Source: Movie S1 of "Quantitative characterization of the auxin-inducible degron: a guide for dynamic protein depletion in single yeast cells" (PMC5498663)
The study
The authors characterise the auxin-inducible degron in single budding yeast (Saccharomyces cerevisiae). A protein carrying the degron tag (AID) can be targeted to the proteasome when the plant hormone auxin is present and the cell expresses the plant F-box protein OsTIR1. Cells grow in a microfluidic device under constant medium flow, so auxin can be added by switching the medium.

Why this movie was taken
It is part of the single-cell measurements of how the tagged protein responds to auxin. The cells express monomeric GFP fused to the degron (mGFP-AID, green), a cytoplasmic reporter whose brightness reports the amount of tagged protein. They are trapped in the device in minimal medium with 10 g/L glucose; auxin reaches them during the movie (its concentration and exact arrival time are not stated for this file). DIC (grey) and GFP are merged in a single panel. Images every 5 min; printed clock hh:mm, 00:00 to 09:55. Scale bar 10 µm.

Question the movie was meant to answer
How does the GFP signal of individual cells change over time when auxin is supplied, and how do mother cells and their daughters compare?

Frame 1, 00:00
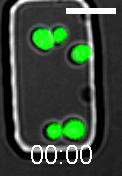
These budding yeast cells continuously make mGFP-AID, a cytoplasmic reporter whose brightness reflects the balance between synthesis and loss. Without auxin, loss should come mainly from dilution as cells grow and divide, plus any auxin-independent turnover. From other work, auxin acts as a molecular glue: it fits into OsTIR1, which assembles with the yeast's own SCF ubiquitin ligase, and holds the degron against it. The tagged protein is then ubiquitinated and destroyed by the proteasome, while synthesis continues. The experiment therefore asks how fast and how far each cell's pool falls to a new balance, and whether daughters, which inherit cytoplasm from their mothers, follow the same course.

At the start the pool is high in every cell, so there is no sign yet of induced degradation. Two large cells each adjoin a smaller partner about 3 µm across, which fits proliferating mothers with large buds or newly formed daughters; a merged image cannot show whether cytokinesis is complete. A fifth cell sits alone against the trap wall. Reporter fills small and large partners alike, as expected for a soluble protein shared through the bud neck, although the signal looks near display saturation, which could hide modest differences in concentration.

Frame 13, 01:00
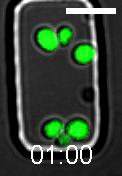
The lower pair has started another budding cycle while its mGFP-AID pool stays high. A small bud becomes recognisable at their junction around 00:30 and reaches roughly 2 µm by 01:00. This suggests that the earlier division was complete and one of the two has passed Start, the commitment point of the cycle. The larger cell is the likelier parent, since daughters usually must grow first, but the crowded junction hides the neck. Budding beside the old division site would fit the axial pattern of haploids.

The bud carries reporter from early on, probably through the open neck. Its weaker signal need not mean degradation: a small bud has less cytoplasm along the light path, and its neighbours remain bright. No cell shows the sustained fall that effective auxin-induced degradation should cause, although saturation could mask a modest loss. The upper pair and the lone cell form no visible bud, so the cells are not cycling in step.

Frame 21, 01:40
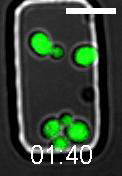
The cells are still proliferating with a high mGFP-AID pool. In the upper pair, a new bud shows at the junction by 01:30, and by 01:35 the older small partner's body has gone, leaving the bud on the large cell. That partner was therefore a daughter that had finished cytokinesis and cell-wall separation, probably carried off by the flow, so its disappearance is physical loss, not reporter degradation. Its signal lingers at 01:35 only because GFP is renewed every 10 min and DIC every 5. Budding next to that daughter supports the axial pattern.

In the lower pair, a second bud emerges around 01:15–01:20, opposite the first, and reaches about 2 µm. Since a cell normally grows one bud at a time, both partners have probably now passed Start, the later one perhaps being the daughter that needed to grow first. The older bud enlarges and brightens as it gains cytoplasm. The lone cell grows slightly without budding.

Sustained reporter in the large cells gives no sign of auxin action; the lower left cell's slight dimming at 01:40 is within flicker.

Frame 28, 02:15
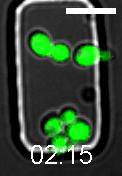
The cells are putting their growth into buds while the mGFP-AID pool stays high. The lone cell, with no visible bud until now, shows one: faint reporter appears beyond the trap wall around 01:50–02:00 and extends over 2 µm from the cell by 02:15. It has therefore passed Start, though the wall could have hidden an earlier stage.

The upper bud widens from about 2.5 to 3.5 µm, more than doubling in volume if roughly spherical, while its mother barely changes. Polarised secretion along actin cables, known from other work, would explain this. Its brightening fits more cytoplasm along the light path, supplied through an open neck. The lower buds also enlarge, more slowly.

The lower left cell dims around 02:00–02:05, with a darker patch probably made by a vacuole that excludes reporter, then recovers. Several cells brighten together at 02:10, suggesting focus or illumination rather than synthesis. There is still no sustained loss pointing to auxin.

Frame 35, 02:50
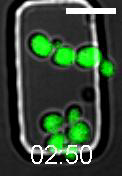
The upper mother has completed one round of division and begun another. A tiny bud appears beside her old division site by 02:40 and shows weak reporter by 02:50, about 65 min after her previous bud became clear, if it is hers as axial budding suggests. Cytokinesis has therefore probably finished, leaving the partner, now over 4 µm across, as a daughter. It stays as bright as the mother, so synthesis keeps pace with dilution in both, within display saturation.

Outside the wall, the lone cell's bud turns from faint and elongated to round and bright, probably through growth and swinging into better focus.

In the lower group, the upper bud moves away from the left cell with the right one, its likelier parent. New reporter also spreads past the bottom wall, possibly another bud, but its parent is hidden. These lower cells dim modestly while the upper ones do not; auxin should reach all almost together, so focus or vacuoles remain plausible and degradation is not established.

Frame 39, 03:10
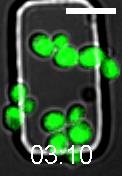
Growth and budding continue without lasting loss of mGFP-AID, so there is still no visible auxin response. The lower cells regain their brightness by 03:00 and keep it, which weakens the case that their earlier dimming was degradation: sustained OsTIR1-driven destruction should push the pool further down. The upper cells brighten in the same exposure, so focus or illumination fits better.

The newest upper bud widens from just under 2 µm to about 3 µm and brightens strongly, as expected if cytoplasm carrying reporter enters through an open neck while secretion expands the wall. The bud outside the trap also enlarges.

Three cells lodge at the left wall by 03:05, probably carried in by the flow. They seem to lack reporter then and shine at 03:10, but this is not rapid synthesis: GFP is renewed only every 10 min, so the 03:05 view still carries the 03:00 signal, taken before they arrived. Their brightness suggests that cells from elsewhere in the device also retain the reporter. The smallest is dimmer, perhaps because it is thinner.

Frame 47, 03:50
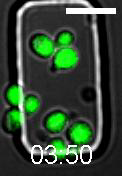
Cells leave the trap in this interval, but mGFP-AID stays high in those that remain, so an auxin response is still not established. The lone cell and its bud vanish together between 03:45 and 03:50, bodies as well as signal, having been bright just before; flow probably carried them off. In the lower group, the upper bud and the one beyond the bottom wall are also lost. Their nearest large neighbours remain, so they had probably separated as daughters after septum digestion, though flow could have torn them away.

The smallest left-wall cell grows from about 2.3 to 3 µm and brightens, fitting a bud or young daughter still accumulating reporter and arguing against strong degradation there. A dark, reporter-free nub beside the central upper cell may be a new bud too thin to show GFP; similar smudges elsewhere make debris possible.

Reporter retreats slightly from the edges of several cells. Near saturation, that could be early loss, but focus or vacuole changes could produce it too.

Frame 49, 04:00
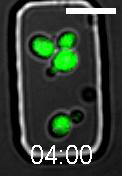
Two cells are now clearly building buds. The dark nub on the central upper cell, uncertain before, is a bud rather than debris: it enlarges steadily to about 2 µm, and by 04:00 reporter extends from the parent toward its base, as expected through an open neck. In the lower group, the dark smudge noted earlier was probably also a bud, since a body of about 2.5 µm with weak reporter holds the same position on what appears to be the lower left cell as that cell shifts.

These buds are dimmer than the earlier upper bud was at a similar size. Small, unsaturated buds could reveal a falling pool before bright mothers do, but their dark DIC contrast also fits poor focus. The remaining large cells stay bright, so auxin-induced loss is still unproven.

The three wall cells and two lower neighbours vanish between 03:55 and 04:00, bodies included, so flow probably removed them. A disturbance from a medium switch is only a guess.

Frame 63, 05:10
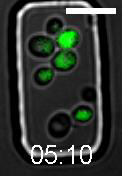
Induced destruction of mGFP-AID begins abruptly between 04:50 and 05:00, the first sustained loss and the pattern expected if auxin has engaged OsTIR1. Until then the pool holds: dips at 04:20 and 04:40 recover, and the lower mother is as bright at 04:50 as at 04:00. GFP is renewed every 10 min, so the loss spans two exposures. The lower mother keeps about a sixth of her 04:50 signal at 05:00 and shows none at 05:10. By then the upper left mother retains about a seventh and the central mother a third. They barely enlarge, so dilution cannot explain this, and bleaching should not spare neighbours.

Two buds, one on the central cell and one that emerged beside the upper left cell around 04:05, brighten until 04:55, then fade with their likely mothers, as cells sharing cytoplasm should. By contrast, the lower bud, which is largely unsaturated, keeps about three-quarters of its 04:50 signal at 05:10 beside a dark mother. Free diffusion through an open neck should even this out, so cytokinesis has probably occurred; a nub on the mother suggests she has begun the next cycle. The upper right daughter also enlarges and stays bright. Daughters may have less OsTIR1 activity or more synthesis, but few cells are visible.

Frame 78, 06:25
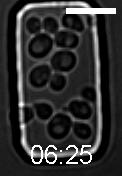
Induced destruction of mGFP-AID now overtakes synthesis in every visible cell, leaving no detectable reporter, though a residue could lie below the display threshold. The upper left mother is dark by 05:20, the central mother by 05:30 and her lower bud by 05:40. The upper right daughter stays near saturation through 05:30, halves by 05:40 and is dark at 06:00. The lower daughter, largely unsaturated, fluctuates without a lasting fall until about 05:50, then is dark by 06:10. Both grow little meanwhile, so dilution is far too slow.

These daughters were therefore delayed rather than resistant. Once the upper right one starts, she falls about as steeply as the upper left mother did, which suggests a later onset more than a slower rate, though saturation may hide her early decline. The lower daughter was never brighter than her mother, so a larger starting pool is a weak explanation; less OsTIR1 or proteasome activity, or more synthesis, remains possible.

The cells keep proliferating. The dark bud above the upper left cell probably slides to the top right corner by 05:35, and two new buds grow above the upper pair. One beside the central mother and one beside the lower mother reach about 3 µm, and a nub appears on the lower daughter. The cells arriving at the left wall are dark too, suggesting the loss extends beyond this trap.

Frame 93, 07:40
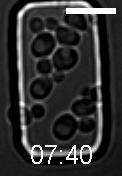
The cells hold the mGFP-AID pool below detection while continuing to proliferate, so induced destruction appears to keep pace with synthesis. No cell regains signal, as expected if auxin persists; new reporter may even be destroyed before GFP matures.

The youngest daughter beneath the central mother swings away at 06:45 and is gone by 07:00, while the larger, older daughter stays. A new bud forms between that daughter and the central mother, from a dark nub around 06:50 to about 3 µm by 07:40; a second bud appears there by 07:30, suggesting that both cells are cycling. The lower mother has lost her previous daughter by 07:15 and carries a smaller bud near the same site. The two buds above the upper pair are also replaced by smaller ones, one by 07:15 and the other by 07:35.

These departures imply completed division and wall separation, with flow clearing the daughters. The replacements never light up, fitting buds that receive depleted cytoplasm and active OsTIR1. Continued budding argues against cell death as the cause of darkness.

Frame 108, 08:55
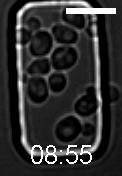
The cells keep the mGFP-AID pool below detection in both mothers and progeny while growth and division continue, so the earlier balance is stable rather than a passing dip. No cell or bud lights up, now over 2.5 hours after the last bright daughter darkened. Daughters built in this period never show reporter, so the mother–daughter delay seen earlier cannot be tested in them.

Below the central mother, the newest bud widens from about 2.1 to 3.6 µm, roughly fivefold in volume if spherical. The older bud beside it elongates between its neighbours, probably pressed by them. The upper left cell's partner slips to the left wall by 08:05, so it has probably separated, and a new bud takes its place by 08:40. The upper right cell's partner moves off and is gone by 08:50. The lower mother's partner is replaced by a smaller bud by 08:45, and the cell above her gains a nub after losing its previous partner. Such turnover implies that the proteins needed for budding are still being made; degradation outpacing reporter synthesis remains likelier than general arrest, although the movie cannot measure synthesis directly.

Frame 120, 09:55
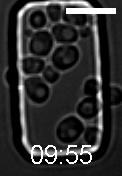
The cells hold the mGFP-AID pool below detection to the end while division continues, nearly four hours after the last bright daughter darkened. This fits a low steady state in which continued auxin action destroys reporter about as fast as it is made, although the movie does not show whether the loss would reverse without auxin.

Near the central mother, a new bud becomes visible by 09:05. The neighbouring daughter shifts along the mother by 09:10 and is gone by 09:35, probably cleared by flow after wall separation. The new bud reaches about 3 µm by 09:55, though its parent is hidden. A bud at the top also appears and grows to a similar size; the nub on the lower right cell roughly doubles in diameter, and the lower mother's partner enlarges. None lights up.

Overall, two daughters that had probably just separated retained reporter longer than mothers, whereas buds probably still joined faded with theirs; all then converged on the same undetectable level. With so few cells and early saturation, that lag is suggestive rather than a measured rate difference.

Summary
These budding yeast continuously make mGFP-AID, so each cell's brightness reflects synthesis against dilution and destruction. With auxin, OsTIR1 should hold the degron against the cell's SCF ubiquitin ligase, marking the reporter for the proteasome.

From 00:00 to 04:50 the pool stayed high while cells budded and shared reporter with their buds; brief dips, including those at 04:20 and 04:40, recovered. Sustained loss began between 04:50 and 05:00. The lower mother was dark by 05:10, the upper left mother by 05:20 and the central mother by 05:30. Two buds probably still joined to mothers faded with them. Two other daughters stayed bright longer, then darkened at 06:00 and 06:10. The cells grew too little for dilution to explain this, and loss at different times in neighbouring cells argues against bleaching or a lamp fault. Induced degradation is the likeliest cause.

From 06:10 to 09:55 no signal returned, yet budding continued and new buds stayed dark, fitting a low steady state.

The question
The movie answers this partly. Each tracked cell passes from a high pool to undetectable signal between 05:00 and 06:10 and stays there. Mothers start together and finish within 20 min of each other; two daughters finish 40–60 min after their likely mothers. The lower daughter was bright at 05:10 beside her dark mother, and the upper right daughter outlasted the upper left cell, her likely mother. The authors' own legend also starts the loss at 05:00 and gives the daughters a 30–40 min lag after mothers clear at 05:30. The lag is not shared by all progeny: the central cell's bud and the bud above the upper left cell declined with their mothers.

The lower daughter, largely unsaturated, shows no lasting fall until about 05:50, and the upper right one falls steeply once she starts, so the delay looks more like a later onset than a slower fall. Saturation still hides the early course in bright cells, GFP is renewed only every 10 min, the auxin arrival time is unknown, cells are few and some parentage is inferred.

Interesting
First, a bright daughter touching a dark mother implies their cytoplasms had already separated, so each cell may set its own degradation capacity. I am fairly confident of separation, not of the cause: unequal OsTIR1, proteasome activity or synthesis could each contribute. In other work, aged mothers carrying a protein deposit, which daughters do not inherit, degrade cytosolic proteasome substrates faster [PMC4635334]; whether these mothers are old enough is unknown. Image OsTIR1 with a spectrally distinct tag, a bud-neck marker and a stable fluorescent control, using unsaturated exposures.

Second, budding may slow for one cycle after auxin. Successive buds assigned to the upper left mother appear about 70, 85 and 80–90 min apart up to 05:35, then 100–110 and 85 min; the lower mother takes about 125 min from 05:10 to 07:15, then 90. Auxin itself slows budding yeast on minimal medium, even without the degron system [PMC12587178], but crowding or age could too. Confidence is low, with two cells and inferred parentage; compare many tracked lineages with and without auxin, including cells lacking OsTIR1.

Third, new buds often formed near the previous division site, suggesting axial budding and haploid cells. Confidence is moderate, because crowding hides necks. Calcofluor staining of bud scars and a ploidy measurement would test it.

